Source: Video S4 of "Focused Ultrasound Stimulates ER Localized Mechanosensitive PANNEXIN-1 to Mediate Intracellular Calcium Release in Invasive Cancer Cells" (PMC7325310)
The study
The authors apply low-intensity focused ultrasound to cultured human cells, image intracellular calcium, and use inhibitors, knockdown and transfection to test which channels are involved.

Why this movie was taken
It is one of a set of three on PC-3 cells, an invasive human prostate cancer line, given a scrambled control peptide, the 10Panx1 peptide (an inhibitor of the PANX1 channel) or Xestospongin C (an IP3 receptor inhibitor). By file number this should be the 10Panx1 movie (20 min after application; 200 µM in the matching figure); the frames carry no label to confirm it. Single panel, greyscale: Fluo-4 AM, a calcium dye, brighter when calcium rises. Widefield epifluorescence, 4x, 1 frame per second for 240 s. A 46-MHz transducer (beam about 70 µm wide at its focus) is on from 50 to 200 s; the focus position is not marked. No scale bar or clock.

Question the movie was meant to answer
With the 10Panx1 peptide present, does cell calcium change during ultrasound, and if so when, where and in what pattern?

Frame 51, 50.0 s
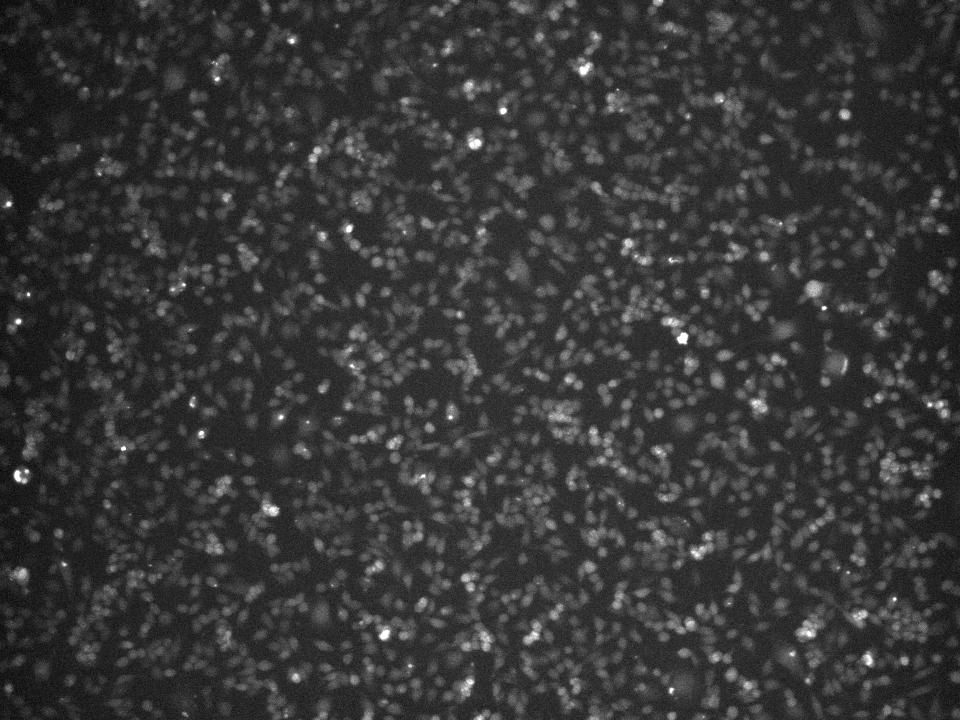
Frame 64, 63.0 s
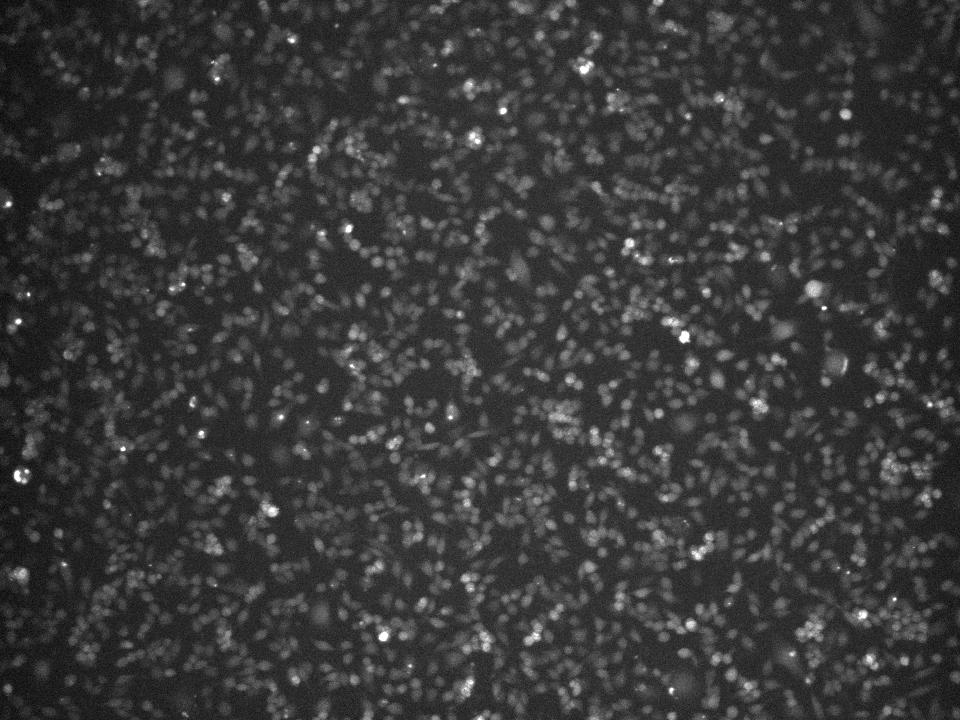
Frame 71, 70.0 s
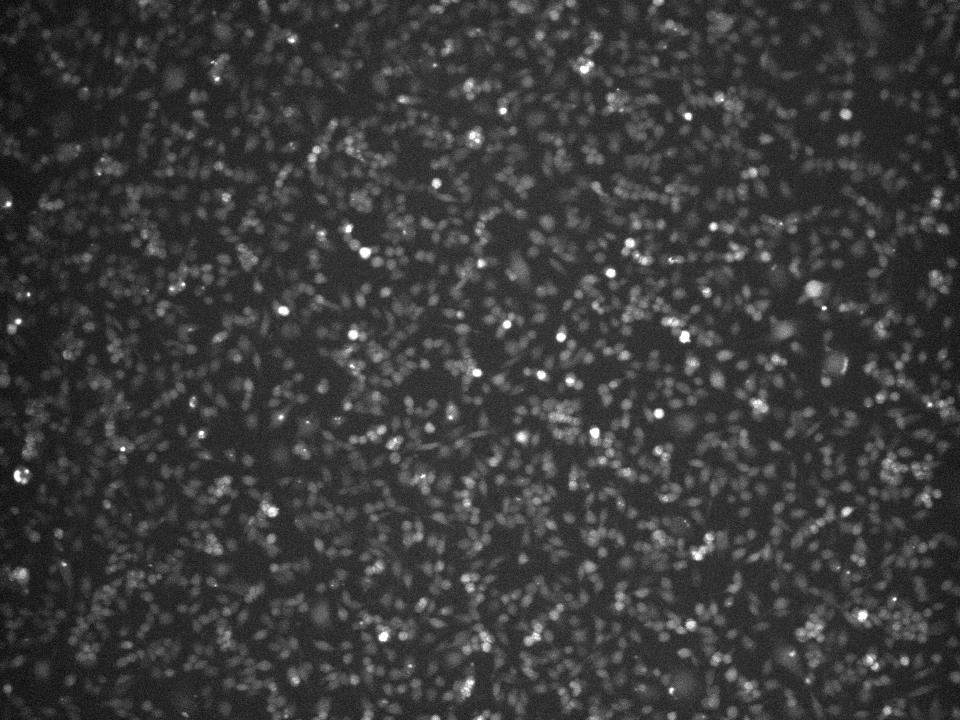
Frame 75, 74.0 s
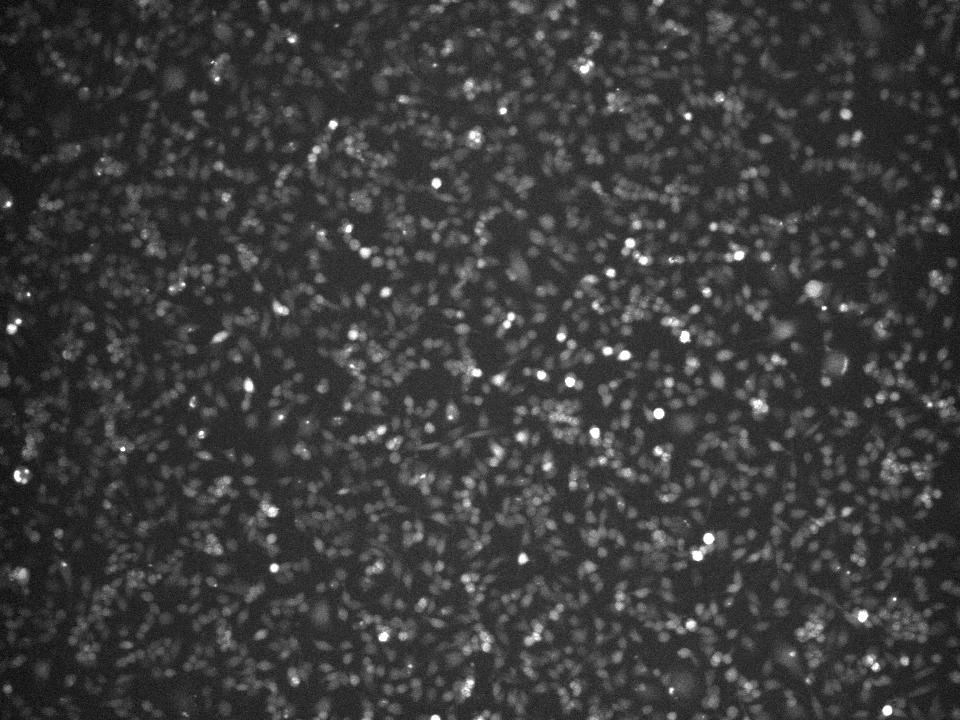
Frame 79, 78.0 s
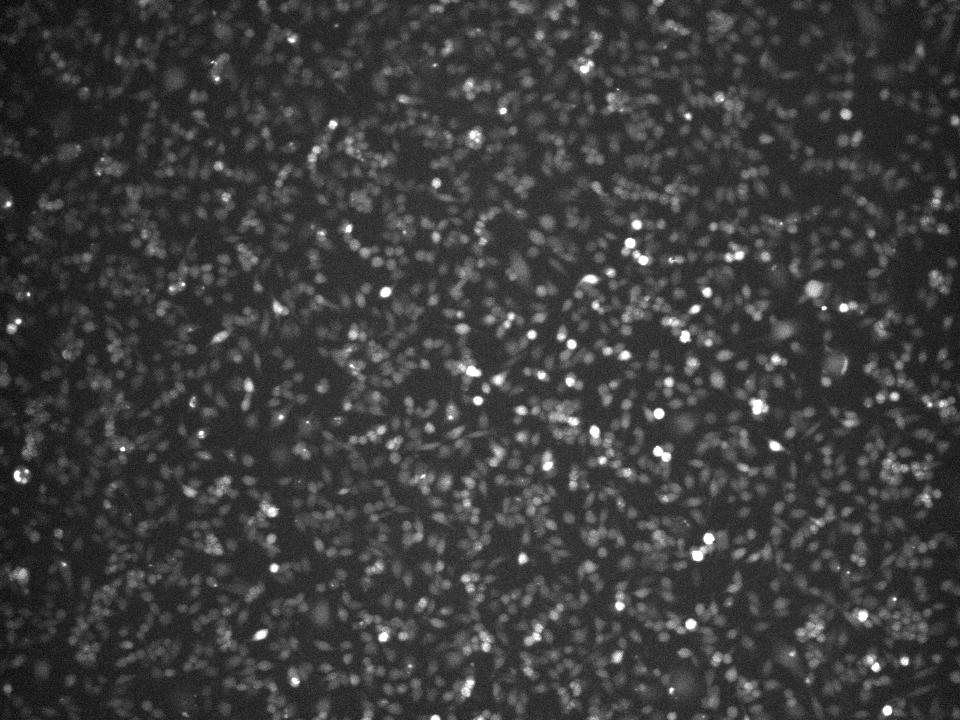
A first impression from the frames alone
A loosely held clump creeps steadily during ultrasound and partly recoils after switch-off. The notes describe one-time jumps at 50 s. In the close-ups this clump also keeps moving upward: a little at 50 s, more by 54 s, further at 68 and 90 s, and farthest from 130 to 192 s. By then it has moved about one cell diameter while attached neighbours stay put. From 205 to 240 s it moves back by roughly a third, and it regains the lobed look it had at 54 s. Creep under steady load followed by partial recoil is what a viscoelastic tether would do (established knowledge). I infer that acoustic force or streaming still acts on the cell layer until about 200 s, so the fading calcium burst does not reflect loss of the mechanical stimulus. The recoil would also be an independent marker of switch-off in an unlabelled movie.

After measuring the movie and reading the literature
Ultrasound pushes loose cells outward; they recoil
In PC-3 cultures about one tracked object in twenty is pushed away from a central point when ultrasound starts, creeps for about a minute, stays displaced, and begins to spring partly back within about two seconds of switch-off, so the push outlasts most of the calcium burst.

Cause first: nothing in these movies measures fluid speed or force, and there is no sham exposure. What follows separates what moved from why.

A bright clump is still until ultrasound starts, then shifts 14 px upward and, from about 201 s, comes back 5.2 px by 240 s, while an attached neighbour stays within 0.3 px. The first reader's observation is right, except that the creep is not steady; it slows to a plateau. A dim patch is uncovered beneath the clump, so tilting or rolling may contribute.

The clump is not alone. In the main movie 61 of 1,106 objects jump at 50 s, 58 of them outward from one point near mid-field. They creep with a time constant near 17 s and hold. In the 10 s after 200 s, 52 of 57 move back, whereas nine sham switch-off windows between 100 and 190 s show a median change of 0.08 px or less; by the end 50 of 59 have recoiled. Movers whose calcium never rises recoil too (26 of 33), so brightening does not explain it. Three other PC-3 movies agree: 46 of 58, 29 of 31 and 37 of 41 recoil. Some results are weaker. Video 1 loses its common centre later in the exposure, and its non-jumping cells show no net recoil by the end. HEK and si-PANX1 have only 7 and 15 movers, the latter inconsistent.

The likeliest cause is streaming of medium outward from the beam, dragging cells that stand above the layer. Movers are mostly the highest-contrast objects and many lie over 300 px from the centre, far beyond a 70-µm beam on my assumed pixel size. A sudden haze drop fits flow but occurs strongly in only two movies.

The inference about calcium holds in a narrower form. In this movie active cells fall from 10.1% to 3.5% between 95 and 199 s while the displaced cells remain displaced and mostly still loaded. So the burst fades although force persists; whether the force stays constant is untested. The recoil marks switch-off in four PC-3 movies. A viscoelastic tether is plausible, not shown.

The source paper plots the fading calcium (Figure 3); I found no mention of moving cells or streaming in the text read or figures opened. Creep and partial recovery under streaming shear, with calcium imaged, is already published for HEK cells (PMC7804118). What remains new is the setting and its use as an internal control. A direct shear origin for distant calcium is unlikely in simple form, since ATP blockers abolish the response.

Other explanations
1. Stage drift or frame shift, <0.02: motion is radial, drift at most about 0.15 px, neighbour still.
2. Focus or magnification change, or heating, about 0.03 as the main cause: would move all objects smoothly with distance; non-jumping objects shift only about 0.07-0.08 px. It may explain that small common part and its slight reversal.
3. Calcium brightening or calcium-driven contraction, about 0.02: the jump precedes calcium (0.1% active at 55 s), and calcium-silent movers recoil in 26/33, 15/21, 20/22 and 4/4 (Videos 4, 3, 5, 1). It does add tracking noise.
4. Direct radiation force, side lobes or reflections instead of flow, about 0.15: not measured; distance from the beam argues against the main lobe.
5. Active motility, <0.02: synchronous at onset and reversing at switch-off.
6. Tilting or rolling instead of tether stretch, about 0.4 for the clump: a dim patch is uncovered beneath it; cannot be resolved in widefield. It changes the tether claim, not the force claim.

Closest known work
NEAREST, opened: PMC7804118. Streaming shear from a 33-MHz surface-wave device on single adherent HEK293T cells: quick displacement, slow viscoelastic creep, small immediate then gradual recovery (about 40 s), lasting residue, calcium imaged alongside. Same: the whole creep-recovery form and the link to streaming. Different: deformation within single cells, up to about 3 µm. LEFT AS NEW: only that loose PC-3 objects show it in an outward field around a focused 46-MHz transducer, in a drug-comparison dataset where it can mark switch-off.
PMC9583098, opened: streaming shears and detaches cultured cells to measure adhesion; the passages read do not describe recoil or calcium.
PMC5545605, opened: same laboratory, 38 MHz, PC-3 calcium wave beyond 1 mm; excludes surface waves using Mylar, credits an extracellular messenger. No streaming passage found by keyword.
PMC3368843 and PMC11935143: abstracts only; radiation force on osteoblasts with calcium, and surface-wave creep rheology with beads.

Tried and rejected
Rejected as main causes: drift, magnification, calcium brightening, motility. Rejected readings: 'steady' creep; a one-clump oddity; scarce movers in HEK or si-PANX1 as proof of weaker ultrasound (fewer loose cells would do the same; the few HEK movers behave similarly); haze drop as a general onset marker; the bending chain as a second measured example; a link between being moved and calcium response, inconsistent across movies. Corrected from my first draft: recoil starts within about 2 s but takes about 40 s to reach a third. A check returned nothing and was replaced by a check. Not runnable: sham, beads, fluid speed, true focus position.

